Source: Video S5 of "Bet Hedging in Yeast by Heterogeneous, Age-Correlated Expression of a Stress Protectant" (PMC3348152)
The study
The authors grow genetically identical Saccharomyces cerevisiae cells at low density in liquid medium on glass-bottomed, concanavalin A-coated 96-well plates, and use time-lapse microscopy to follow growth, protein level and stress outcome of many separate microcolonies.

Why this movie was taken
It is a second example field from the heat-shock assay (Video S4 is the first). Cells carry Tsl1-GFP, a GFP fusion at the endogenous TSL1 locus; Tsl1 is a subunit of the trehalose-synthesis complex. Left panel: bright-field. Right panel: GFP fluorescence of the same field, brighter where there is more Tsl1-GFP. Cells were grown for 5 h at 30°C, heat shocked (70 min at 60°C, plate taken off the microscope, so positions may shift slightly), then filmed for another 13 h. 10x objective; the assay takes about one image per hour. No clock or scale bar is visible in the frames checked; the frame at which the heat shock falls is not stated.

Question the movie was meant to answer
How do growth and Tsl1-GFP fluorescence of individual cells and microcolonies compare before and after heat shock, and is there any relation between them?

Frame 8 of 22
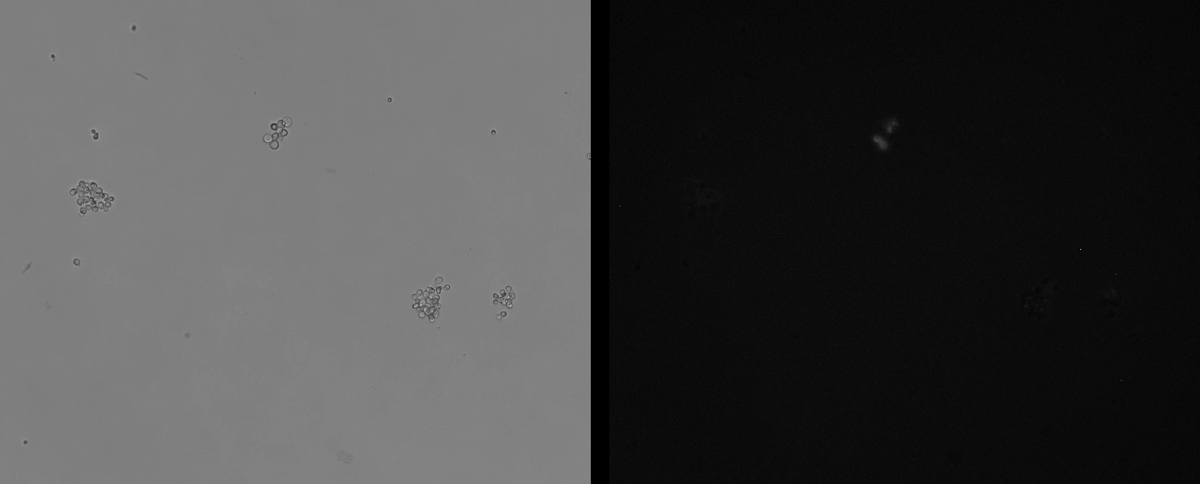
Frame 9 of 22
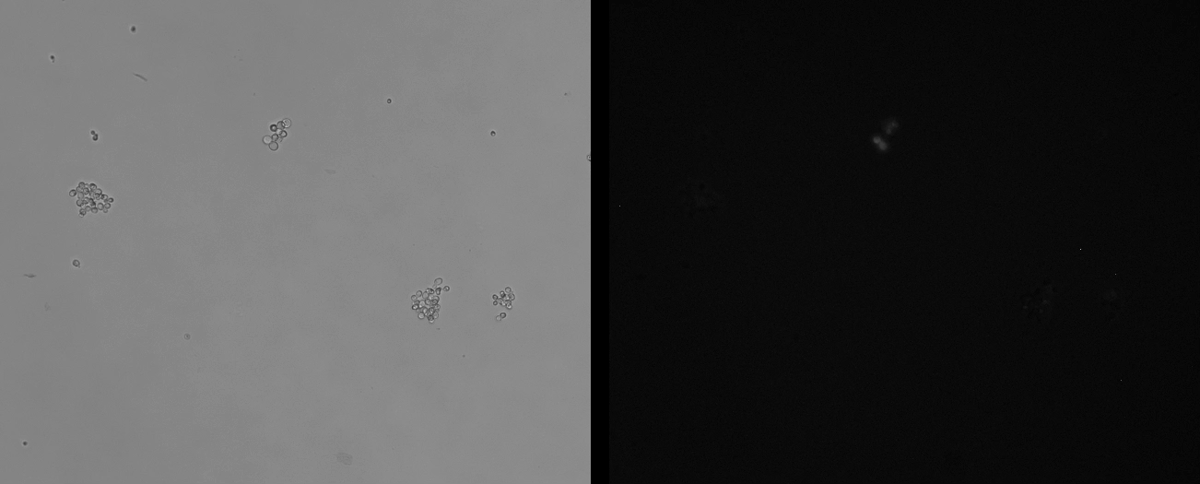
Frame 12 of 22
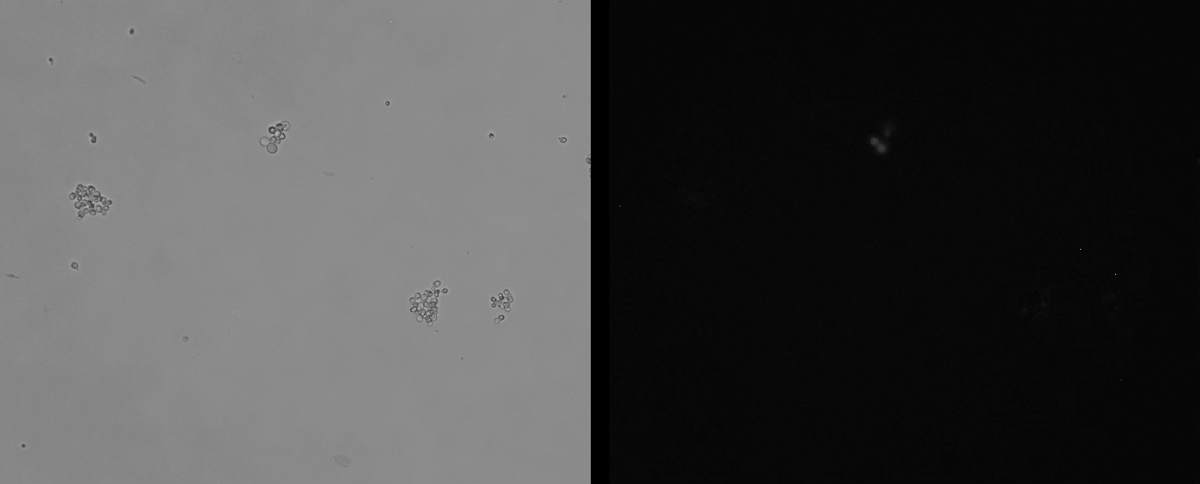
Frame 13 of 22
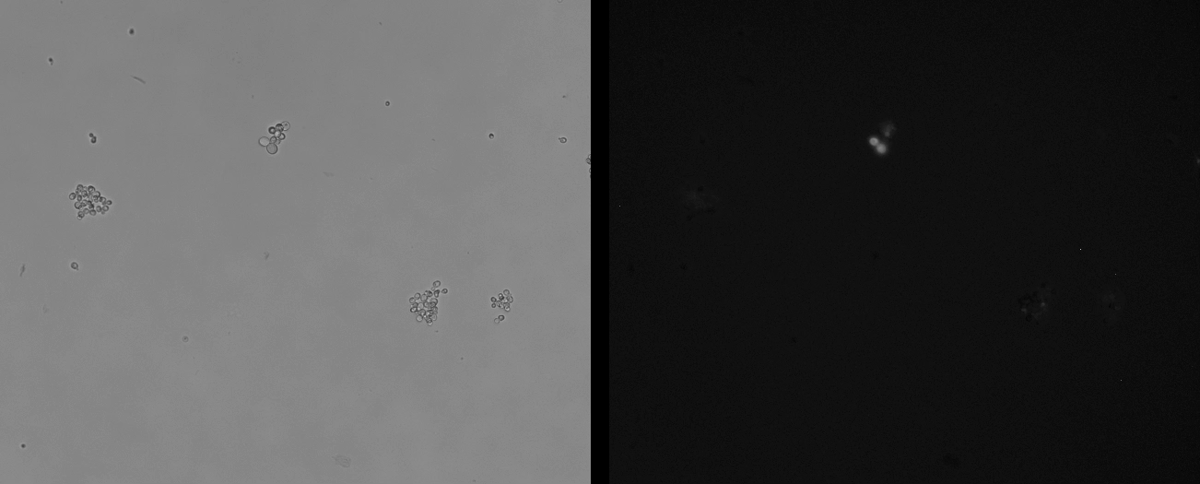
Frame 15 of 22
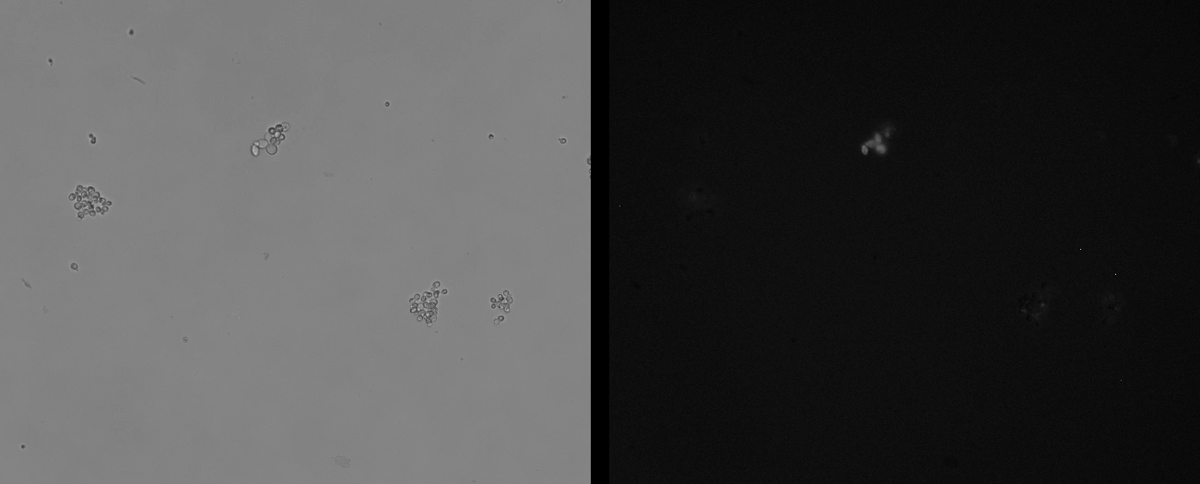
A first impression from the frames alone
Two touching cells with similarly high Tsl1 take very different times to restart. Frames: after the heat shock the two neighbours are the brightest cells in the field. The outer one widens (frame 13), buds (frame 14) and has a large daughter by frame 15. Its partner stays round, grey and without a clear bud through frame 17, after which it is covered by new cells. Inference: high Tsl1 may mark cells able to survive without setting when they re-enter the cell cycle. The lag could depend on cell-cycle stage at heating, residual aggregates, replicative age or vacuole and membrane damage. A lag difference of at least about three hours, if imaging is hourly, between adjacent cells would not be explained by clone-level growth rate or medium. Caveat: the second new body (frame 15) could be the partner's bud.

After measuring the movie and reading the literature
Two heat-shock survivors probably restarted almost together
Two touching yeast cells that survived a heat shock seemed to restart hours apart, but the "late" cell was already swelling before its neighbour and probably budded within about an hour of it, with its first bud hidden beside dead cells.

Yeast that survive a severe heat shock must repair, regrow and bud. The first reader saw two touching, Tsl1-rich survivors and thought one restarted at least three hours before the other. This is one pair in one movie, and two things cannot be tested: no bud neck is resolved, and Tsl1 at the moment of heating cannot be matched because the clone rearranged between frames 6 and 8.

The pair itself is real. In frame 8 mean GFP was 40 and 39 above background. The outer cell has a clear bud in frame 14.

The long delay is not supported. The "silent" partner grew first: its area rose from 54 to 82 px2 between frames 10 and 13, while the outer cell enlarged mainly from frame 13. In frame 15 a large bright body appears against the dead cells, touching both survivors. Its long axis points to the partner in 9 of 9 refits, 0.3-2.3 px from its centre against 4.9-9.1 px for the outer cell. The same test finds the true mother of the visible frame-14 bud in 3 of 3 fits, but fails in frame 15 after that daughter swings round. The GFP ratio of partner to outer family was 1.35-1.55 in frames 9-14. In frame 15 it is 1.11-1.37 if the body is the partner's and about 0.6 if it is the outer cell's, in 5 of 6 refits; the sixth disagrees. A model-free split gives about 1.55 against 0.55.

Some measurements go against this reading. In frame 16 neither parentage keeps the ratio (about 2.0 or 0.6), frame 17 is worse, the partner's own GFP recovers after frame 15, and the frame-17 axis does not point to the partner. A hidden bud in frame 14 improves the fit but its brightness is unstable. I put the shared restart at about 75% and the first reader's version at about 18%.

What would cause any remaining delay is untested. The partner began smaller, and cell volume is known to set time to bud emergence on leaving quiescence (PMC5798409).

In Video S4, the only other heat-shock movie, one pair of bright touching cells (94 and 101) does look staggered: one has a daughter by frame 10, the other no visible bud until about frame 15. Hidden buds were not excluded.

The source paper scores survival per microcolony; I found no restart time for single neighbours in its text or in Figures 3, 4, S7 and S10. For this movie the finding is most likely a missed bud.

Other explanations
1. The body is the outer cell's second daughter and the partner first buds about frame 18 (first reader's version). For: it touches the outer cell; a pale body below the partner in frame 18 could be the partner's first bud; a detached daughter's axis need not point to its mother. Against: axis in 9 of 9 refits; GFP ratio would fall from about 1.4 to about 0.6; three progeny of one cell within two frames; the partner's growth then plateau with no bud. About 18%.
2. The body is the original outer cell pushed aside and the cell in its place is the daughter. Against: the outer outline is continuous in frames 13-15 (x 264.3, 263.8, 261.8; area 85, 93, 99). About 3%.
3. A third survivor from the dead cluster. Against: the body is nearly as bright as the pair, those cells are dim. About 4%.
4. Imaging artefact: drift was corrected on dead colonies, no duplicated frames, and within-frame ratios avoid brightness scaling. The apparent long delay itself is, on the best reading, an overlap artefact.

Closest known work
Nearest: PMC5798409 (opened by passages): time to bud emergence on leaving quiescence depends on cell volume; chronological age matters too, probably through trehalose. 80% of mothers but 40% of daughters restart in under 2 h. Same measure, different stress. Nothing new is left for Video S5 if its pair restarted together; only the single S4 candidate would differ (heat killing, matched Tsl1).
PMC3348152 (opened; source): same assay; survival and Tsl1, no per-cell restart time found.
PMC6241136 (passages): same assay with Tsl1-GFP and cAMP/PKA/Msn2; survival in the passages read, not lag.
PMC7876269 (passages): Tsl1/Tps1 and microcolony growth variation; initial lag clusters after plating, no heat killing in the passages read.
PMC9678356 (passages): single-cell growth recovery after salt stress.
PMC4676927 (passages): single-cell heat damage by membrane probes, not bud timing.

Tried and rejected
Raw GFP across frames (brightness scale varies). Watershed in frames 8-9 (markers misplaced by drift). Bright-field ellipse of the new body (cost 18-29; 121 and 49 degrees), replaced by the GFP ellipse. Body axis in frame 17 (misses the partner by 8.8 px; the body is near-round or tilted there, so it is not support). Hidden-bud fit in frame 14 (flux unstable); spot/partner ratio there 0.351 against 0.306-0.342 earlier, possibly glow from the outer cell. GFP half-width of the S4 cell (too coarse).

